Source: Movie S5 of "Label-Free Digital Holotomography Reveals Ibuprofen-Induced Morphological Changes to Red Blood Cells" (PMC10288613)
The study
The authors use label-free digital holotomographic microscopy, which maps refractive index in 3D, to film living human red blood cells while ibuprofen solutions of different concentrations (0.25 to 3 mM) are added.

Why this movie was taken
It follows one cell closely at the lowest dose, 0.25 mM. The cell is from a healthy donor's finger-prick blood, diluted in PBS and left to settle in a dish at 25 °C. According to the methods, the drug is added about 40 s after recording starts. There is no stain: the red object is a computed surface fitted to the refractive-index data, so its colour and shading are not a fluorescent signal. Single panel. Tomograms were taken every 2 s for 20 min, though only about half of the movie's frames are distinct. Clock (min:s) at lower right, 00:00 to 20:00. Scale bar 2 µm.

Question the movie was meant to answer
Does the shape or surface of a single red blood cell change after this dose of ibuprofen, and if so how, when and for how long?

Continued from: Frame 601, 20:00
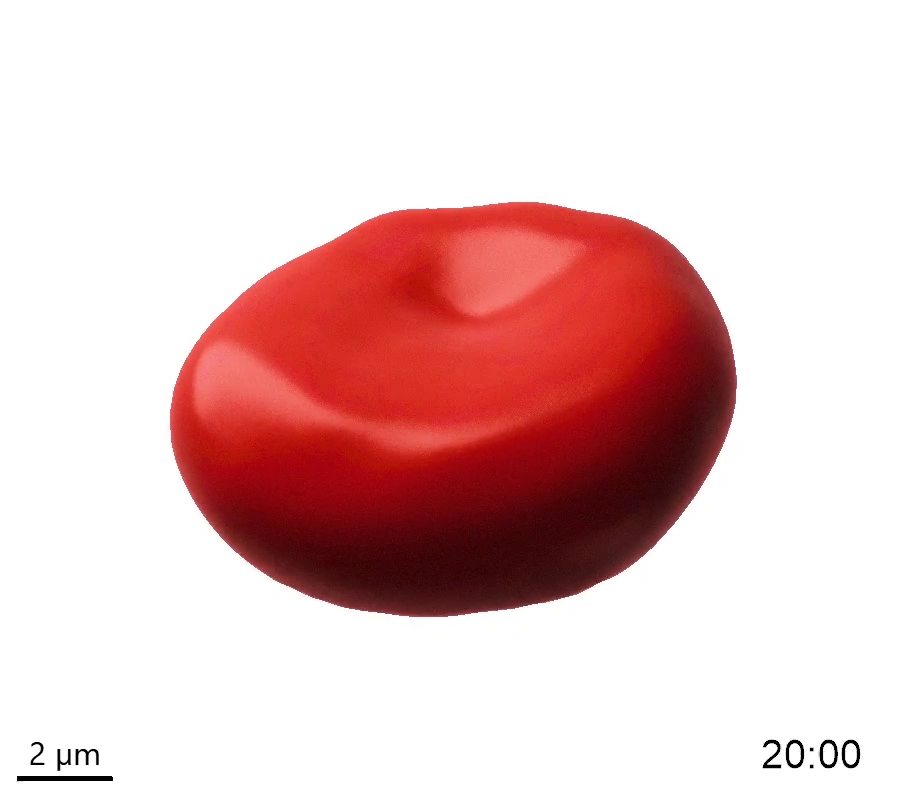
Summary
A red cell's shape reflects a balance between its two bilayer leaflets, the elastic spectrin-actin skeleton beneath them, and cell volume. This cell began as a smooth discocyte with a deep central dimple (00:00–00:28). It was displaced at 00:32, together with the whole dish, probably as the solution was added, lost its dimple by 00:36 and was crenated by 00:44. Blunt knobs multiplied until about 01:04, and the plan-view diameter of the same cell in the companion field recording fell from about 7.3 to 6.7 µm. The cell then stayed bumpy while its knobs slowly shifted (01:24–04:36). It began to spread after about 03:20 and continued until about 09:00. Its upper-face knobs fused into one mound by 07:04, the mound split by 07:44, and the last two knobs were gone by 08:08 and 08:28. What remained until 20:00 was a slightly lopsided disc with a shallow, roughly central dimple. Transient outer-leaflet expansion by ibuprofen, resisted by spectrin and later eased by inward movement or dilution, is the probable mechanism, but the movie shows only shape.

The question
Yes, this cell's shape and surface changed. It went from discocyte to echinocyte-like within about 12 s (00:32–00:44), stayed clearly bumpy for about eight minutes, and then returned most of the way to a disc. Compare 00:00 with 00:48 and 04:36 for crenation, and 08:36 with 20:00 for recovery and its plateau. The last frame still has a shallower dimple, so not all of the change reversed in 20 min. The movie answers how, when and for how long clearly for this cell, but only partly whether ibuprofen was the cause. Change began slightly before the nominal 40 s addition, and there is no vehicle control or volume measurement. Two companion recordings help. In the field at this dose, all ten complete cells changed in the same few seconds, so the trigger was shared across the dish. A cell given 1.5 mM was still crenated at 20:00, which fits an effect that depends on dose.

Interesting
First, the cell recovered with no visible washout. Shape changes caused by amphipathic molecules are known to be reversible at constant area and volume (PMC6474605). Here ibuprofen may equilibrate between leaflets, or a local pulse of drug, salt or pH may have dispersed. That recovery occurred is fairly certain; its cause is not. Four of the ten cells in the same field still carried distinct knobs at 20:00, so dispersal of one shared pulse would not by itself explain the timing; cells may differ in age or skeleton. Vehicle-only addition, pre-mixed perfusion at constant dose, and volume measurement would separate these.

Second, recovery went through quick steps: knobs fused between 06:56 and 07:04, one knob merged into the rim between 08:00 and 08:08, and its neighbour dropped between 08:24 and 08:28, after minutes of slow rearrangement. This could be elastic snapping between stable shapes, with moderate confidence because surface fitting may exaggerate abruptness. Faster tomograms of many cells, compared with spectrin-bilayer models, would test it.

Third, the final disc is about 6% wider in plan view than at the start, and its dimple is shallower, so this is not an effect of tilt. The hollow's apparent switching between funnel and bowl happens within seconds and is probably fitting noise, because the centre's refractive-index signal is no more variable than before the drug. Residual drug, an altered skeletal resting shape, water gain or ageing in PBS could explain the wider, shallower disc. Confidence is fairly high in the change and low in its cause. Washout with albumin, untreated 20 min controls, and flicker or stiffness measurements before and after would help.

